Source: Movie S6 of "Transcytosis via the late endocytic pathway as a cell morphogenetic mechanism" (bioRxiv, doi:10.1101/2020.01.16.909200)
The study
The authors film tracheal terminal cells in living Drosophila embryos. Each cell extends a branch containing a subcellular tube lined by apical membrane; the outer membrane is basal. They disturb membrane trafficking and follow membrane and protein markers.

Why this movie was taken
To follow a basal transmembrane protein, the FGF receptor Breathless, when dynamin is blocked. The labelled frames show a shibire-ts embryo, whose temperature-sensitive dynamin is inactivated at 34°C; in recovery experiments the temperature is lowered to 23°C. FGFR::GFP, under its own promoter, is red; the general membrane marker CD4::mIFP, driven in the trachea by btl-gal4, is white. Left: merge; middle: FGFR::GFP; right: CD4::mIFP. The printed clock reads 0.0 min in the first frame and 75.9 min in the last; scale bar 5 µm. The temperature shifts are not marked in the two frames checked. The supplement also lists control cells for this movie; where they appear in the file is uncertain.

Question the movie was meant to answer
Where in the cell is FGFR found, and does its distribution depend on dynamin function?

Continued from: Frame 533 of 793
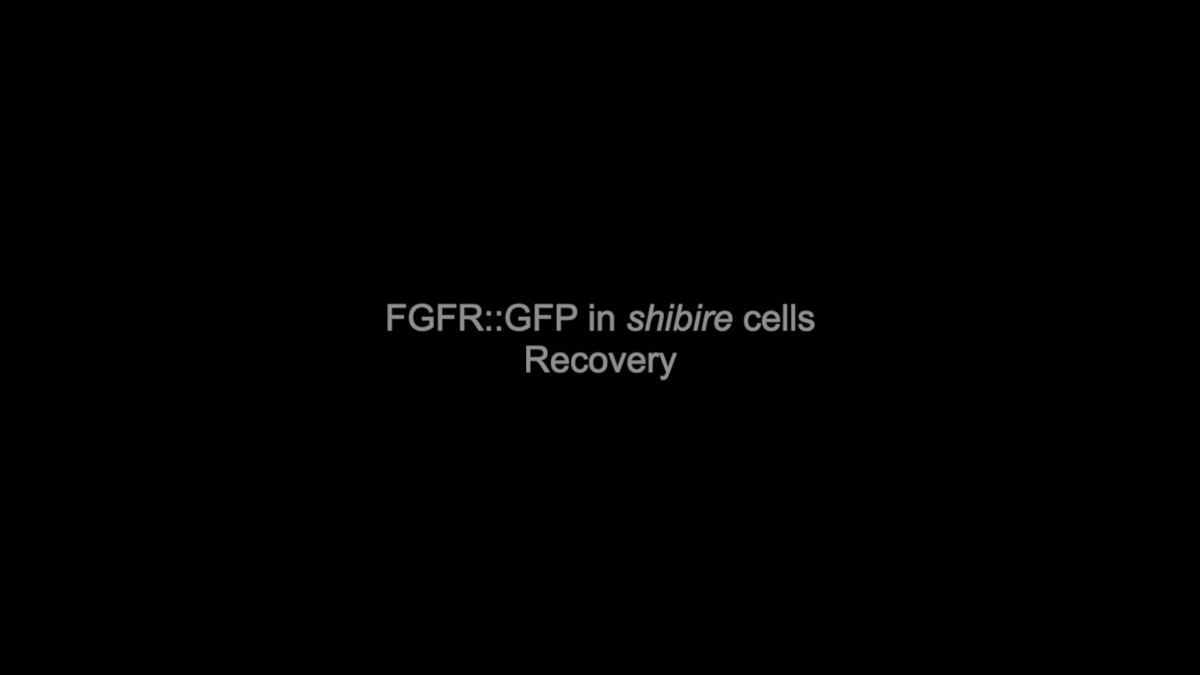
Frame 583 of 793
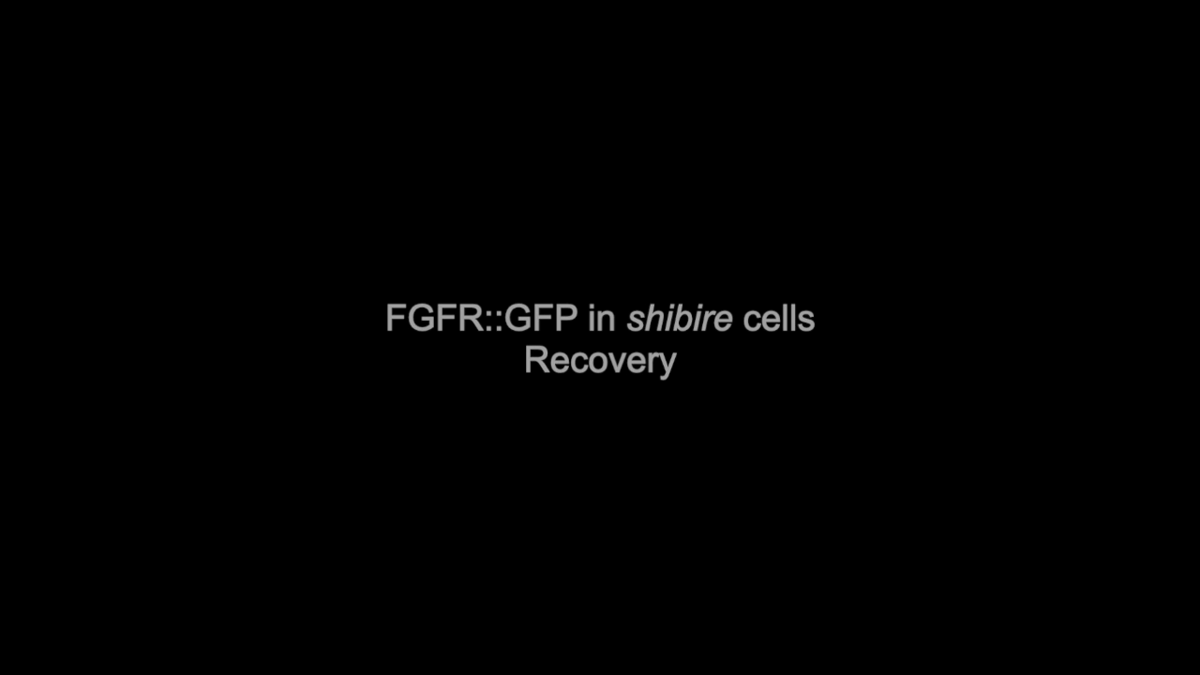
The terminal cell is still out of view while the recovery title stays up, so these frames add nothing about where Breathless sits or whether dynamin is working again. The cell may have kept trafficking receptor during an unfilmed gap, and only the clock on the next cell image can show how long that was. If the clock runs on from 46.2 min to its final 75.9 min, recovery would be followed for at most about 30 minutes. That is probably long enough for restored scission to act on stalled membrane, but perhaps not for the cell to degrade all the receptor it had gathered.

One caution remains about the earlier sequence. Its title places the pool's growth during the block, and the control cell showed no such mass, but that control was older, already elongated and filmed for only 14 minutes, so ordinary development is not excluded as a cause.

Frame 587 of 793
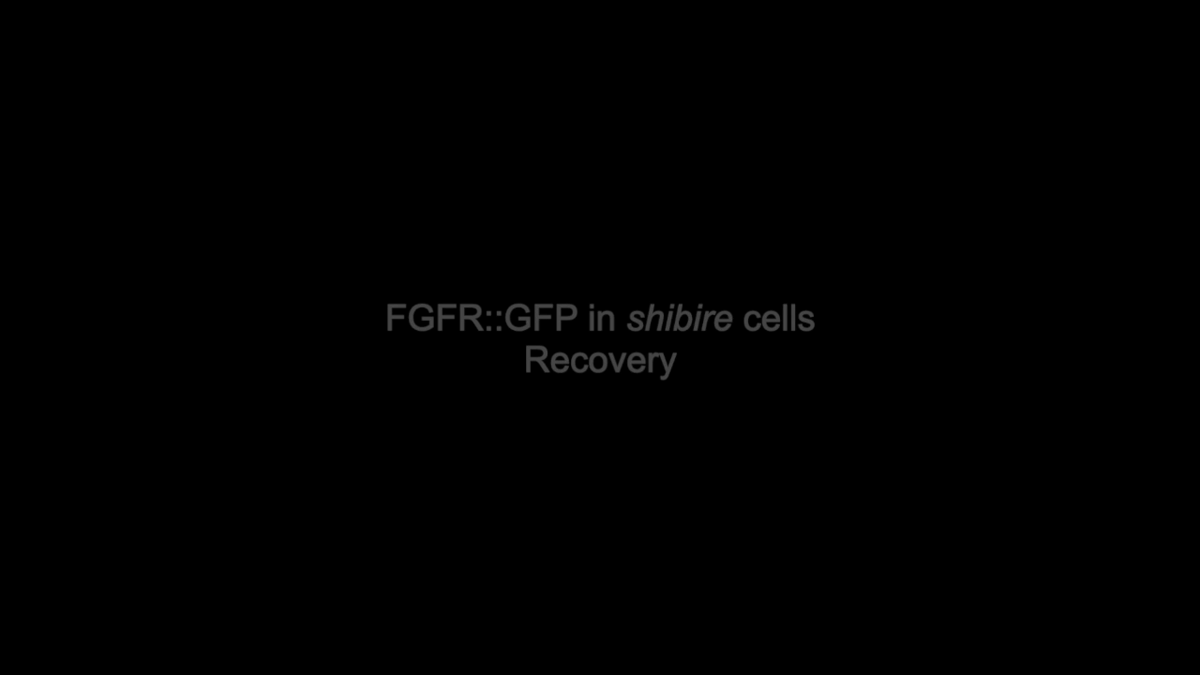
The terminal cell is still out of view, and only the recovery title fades, so nothing new can be said about Breathless or dynamin activity. The next cell image will be the first evidence of how the receptor pool responds.

One caution for that comparison is that the cell probably keeps making FGFR::GFP from its own promoter while it clears older receptor, and bleaching could dim the signal too. A weaker pool alone would therefore be poor evidence for restored scission. Loss of the mass while Breathless stays on the filopodia and cell edge, or its break-up into separate puncta, would say more about where the receptor goes.

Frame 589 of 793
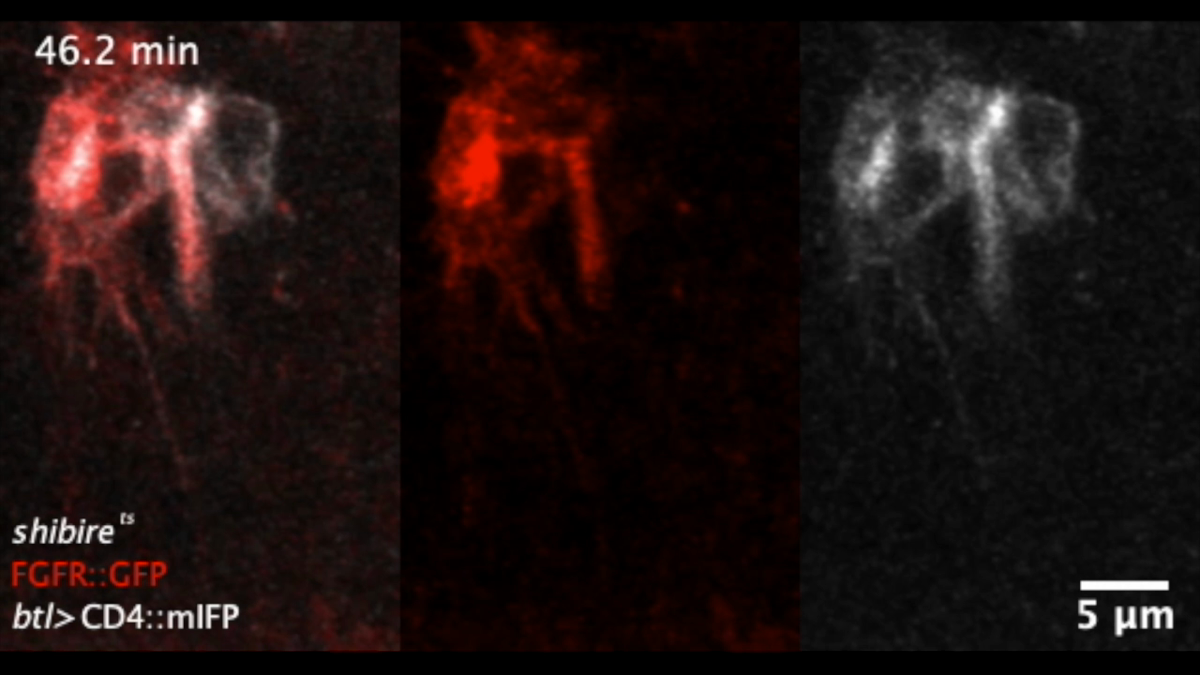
The same terminal cell returns at 46.2 min, so no biological time has passed across the title, and I withdraw my suggestion of an unfilmed gap. The large inner Breathless pool still flanks the probable nucleus with the CD4::mIFP streak at its core, while receptor also lines the rod-like process and the roughly 11 µm filopodium. The cell can therefore serve as its own before-and-after comparison.

This is best read as the end of the block and the baseline for recovery: receptor held in a dense pool, with some still on the exploratory surface. The authors' sequence implies that cooling starts about here, but Shibire dynamin probably needs minutes to regain activity, so nothing seen yet reflects restored scission. The remaining clock allows about 30 minutes to see whether the pool breaks up, shrinks or persists.

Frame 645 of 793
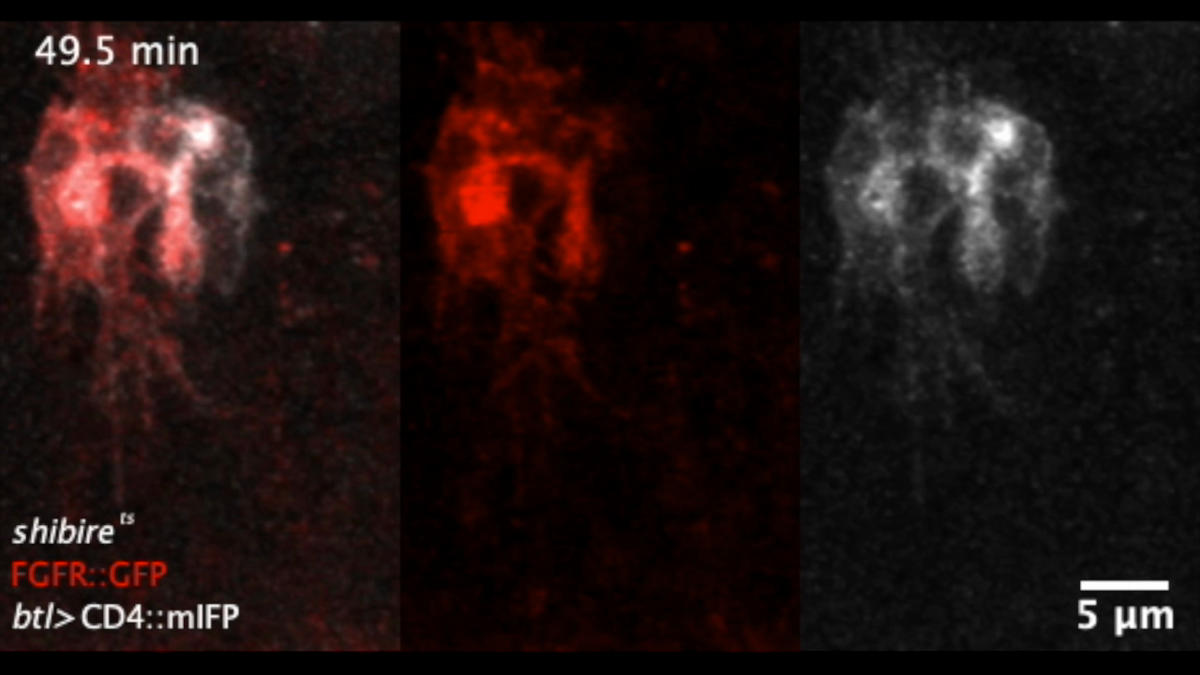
The terminal cell still holds its inner Breathless pool 3.3 minutes into the recovery sequence, but the membrane within it is rearranging. The receptor mass has drawn into a rounder body of about 3 µm beside the probable nucleus, and the CD4::mIFP streak at its core has become a dimmer, mottled patch. Restored scission could be starting to cut up packed infoldings, yet a tilted membrane sheet would look similar. Few separate puncta carrying both markers have appeared around it, so clear dispersal has not begun; dynamin may need longer.

The basal surface has changed more. The single long filopodium gives way to a broader, forked receptor-bearing projection with one faint filopodium reaching beyond it. The rod-like process shortens to about 7 µm and swells at its end, so I would drop the idea of a stable stalk. The neighbouring cell narrows too, so some of this may be shared movement or a depth change.

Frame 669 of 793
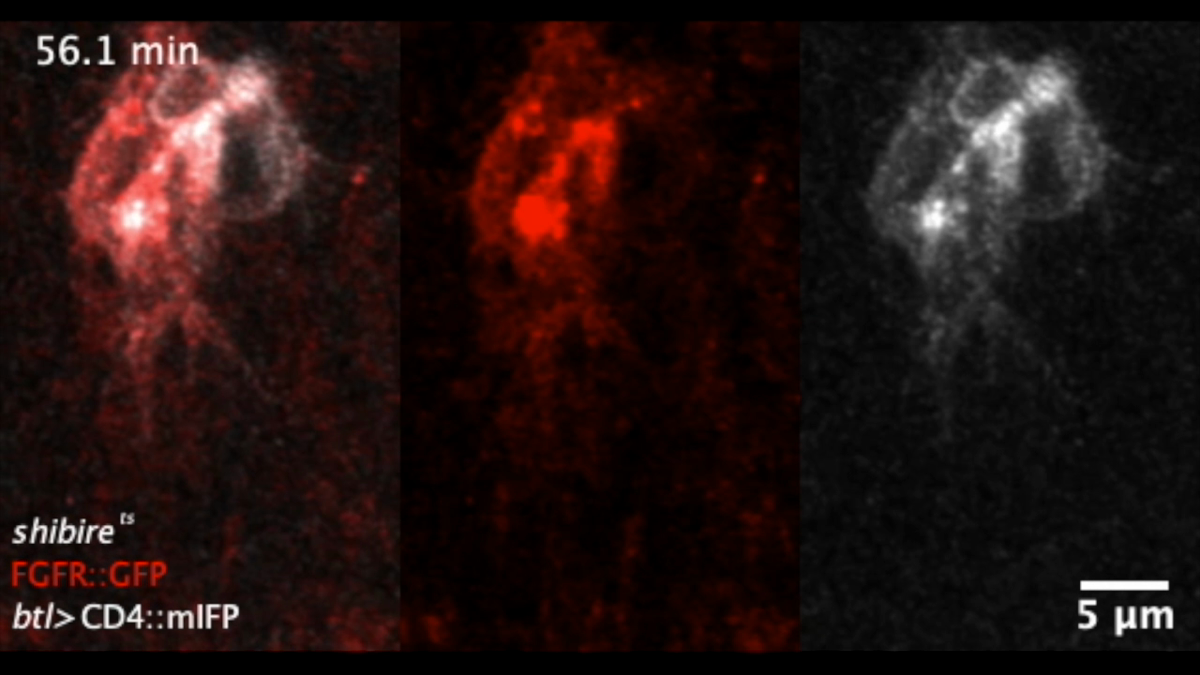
The terminal cell keeps its inner Breathless pool nearly 10 minutes into recovery. The receptor mass stretches out at 52.8 min, then by 56.1 min draws into a body of about 3 µm with a bright CD4::mIFP core. The dimmer core in my last note was therefore not lasting break-up, and restored scission is not yet evident.

The body now ends a straight band, about 10 µm long, that reaches the compact CD4 patch and carries both markers. The control's tube takes the same route from patch to branch, so this band is probably the tube, with extra membrane and receptor in or around it. The control also keeps receptor-bright bodies near its tube tip, so the body at the band's end could be an oversized version of that pool; infolded basal membrane still fits.

The rod-like process lengthens, then withdraws to a short stub, while filopodia shorten and re-emerge, still carrying receptor. The arch's opening between pool and rod has nearly closed, whereas a separate dark oval lies in the lobe on the far side of the band. I cannot now tell which of these spaces holds the nucleus, and cell tilt could have hidden the first.

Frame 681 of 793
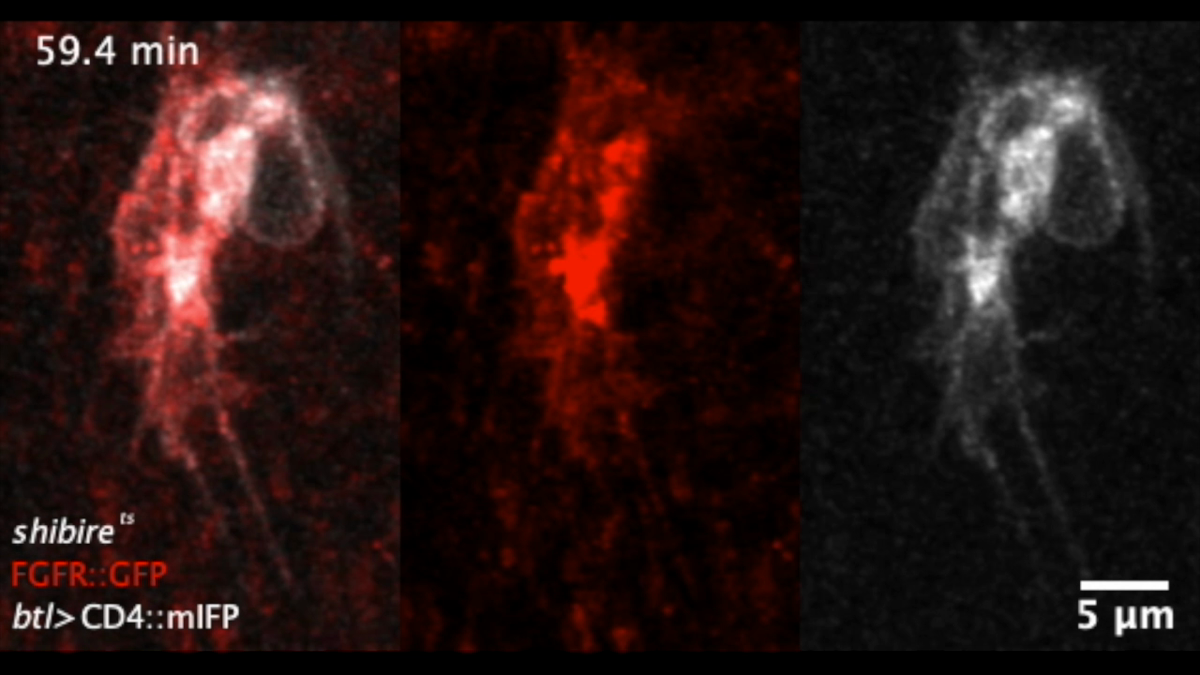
The terminal cell lengthens toward its exploratory front and carries the inner Breathless pool forward with it. Part of the shift is shared with the neighbouring cell, but the pool moves about 2 µm farther and now tapers to the base of the filopodia. It is longer, about 3 by 5 µm, and keeps a bright CD4::mIFP core. Its brightest part, about 9 µm², is the largest of the sequence so far, against about 6 µm² when recovery began. Thirteen minutes into the recovery sequence the pool has therefore peaked rather than cleared, although crowding of the cell or a slightly brighter background could contribute. Lying at the end of the probable tube, it could be tube membrane or endosomal material moving with the growing tip, or basal infoldings pulled forward as the cell stretches.

A few small receptor puncta sit beside the pool with little matching CD4::mIFP. They might be the first vesicles released by restored scission, but they are too few to count as dispersal.

The two main filopodia now extend roughly 10 µm, traced more clearly by CD4::mIFP than by receptor. Membrane supply for protrusion therefore continues. The band behind the pool has thickened into a broad block carrying both markers, more than a normal thin tube would readily explain.

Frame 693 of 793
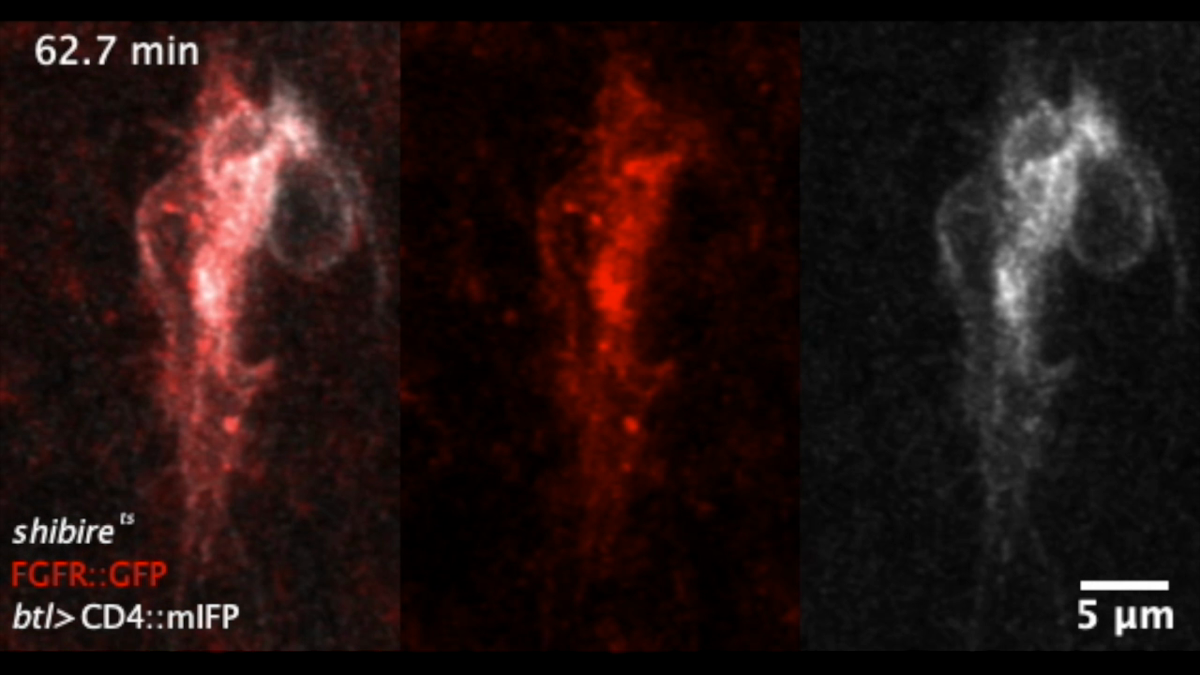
The terminal cell begins to loosen its inner Breathless pool, about 16 minutes into the recovery sequence. The blocky mass at the filopodial bases gives way to a narrower, weaker focus that merges with the band behind it into one column, and its CD4::mIFP core dims too. The brightest receptor area falls from about 9 to 3 µm² while background and the rest of the cell change little, so this is a real loosening at the level of one time step. Distinct receptor puncta now lie outside the column: two in the lobe beside it and a bright one about 6 µm ahead in the protrusive front, with only faint CD4::mIFP. This is the best hint so far that restored scission is releasing receptor-rich vesicles. The control also carries bright receptor bodies near its tube tip, so the puncta may mean a return toward the normal pattern. They are few, and focus or stretching could contribute.

The front has changed from two long, separate filopodia into a slender, receptor-bearing taper with a short side spike, so the surface is still remodelling. The dark space in the lobe beside the column is now clear beneath a thin membrane edge. It lies on the far side of the column from the neighbour, so it continues the lobe's own oval rather than the arch's opening, and is probably the nucleus.

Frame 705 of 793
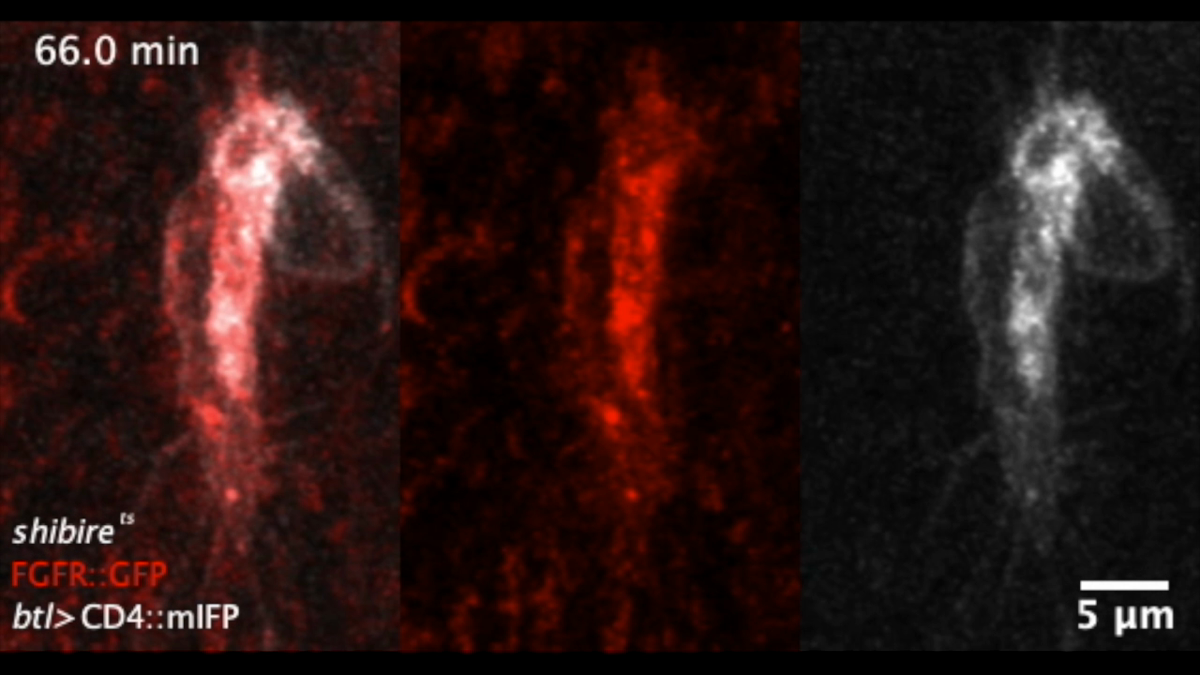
The terminal cell spreads its inner Breathless pool along the branch axis, about 20 minutes into the recovery sequence. The single focus is now part of a straight, even column roughly 2.5 µm wide and 13 µm long, and CD4::mIFP breaks into several clumps along it, reaching about 3 µm farther toward the front while the neighbour's far edge stays put. This is redistribution more than clearance. The column follows the course of the control's tube, so an extending tube still loaded with membrane and receptor fits best; infoldings being cut into smaller compartments, or simple stretching, would also fit.

Receptor puncta with little CD4::mIFP persist, including a large one at the base of the front and a smaller one ahead; whether they are the earlier ones cannot be traced. Background receptor signal has risen again, yet the brightest part of the pool stays small, near 2.5 µm². The dimming I noted at 62.7 min was therefore not just a background change, although focus could still contribute.

The slender front now spreads fine filopodia sideways, seen best with CD4::mIFP, so the basal surface is still exploring.

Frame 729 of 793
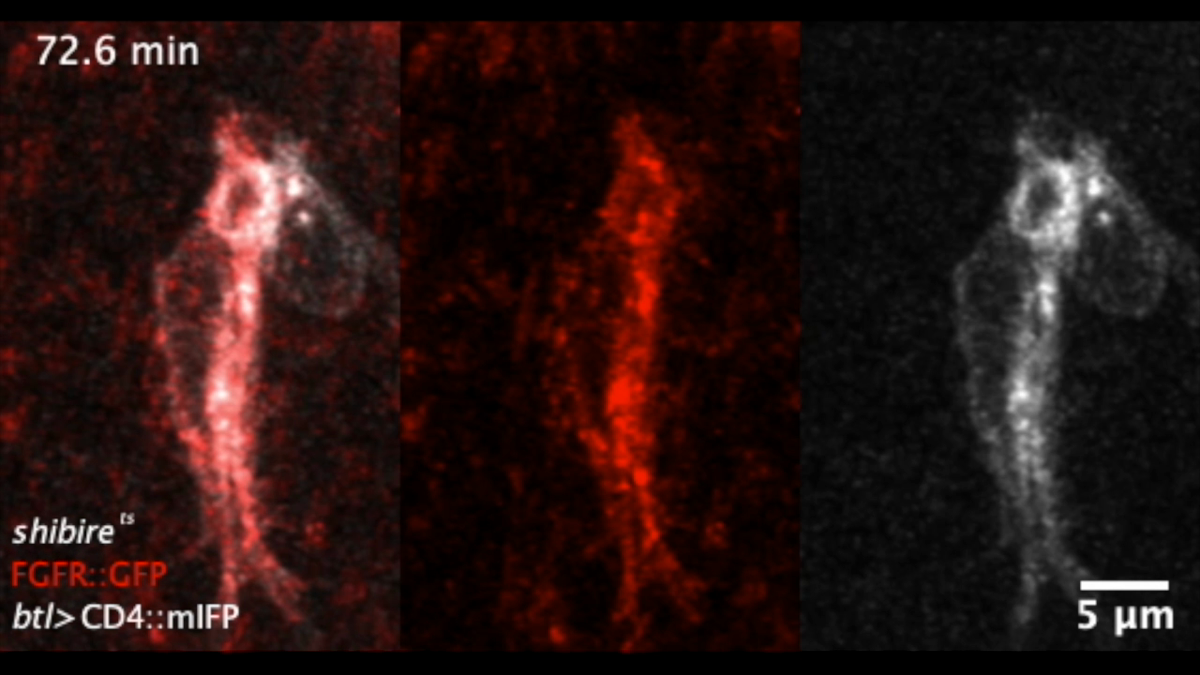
The terminal cell thins its inner Breathless pool along the branch, about 26 minutes into the recovery sequence. The broad column first becomes uneven at 69.3 min, with bright receptor both beside the neighbour and farther forward, then by 72.6 min narrows to roughly 2 µm and runs into the protrusive front. One receptor-rich focus remains along it with CD4::mIFP at its core, so the pool is redistributed rather than cleared. Restored scission may be resolving packed tube membrane or infoldings, but the cell and its neighbour have both shifted forward by 2-3 µm, so stretching probably contributes.

Breathless also lines the front more strongly than at 66.0 min, as the diffuse taper becomes a fork with prongs several µm long. Receptor there could be recycled, newly secreted or simply carried with basal membrane. Small puncta dot the lobe's edge, while the large one at the front's base is no longer distinct.

Both markers trace a clear ring, about 4 µm across, beside the neighbour. A rounded, membrane-edged space has sat there since at least 56.1 min, so it is not newly formed. It might be a second nucleus or a loop of membrane at the tube's entry; receptor in its wall suggests it belongs to the terminal cell.

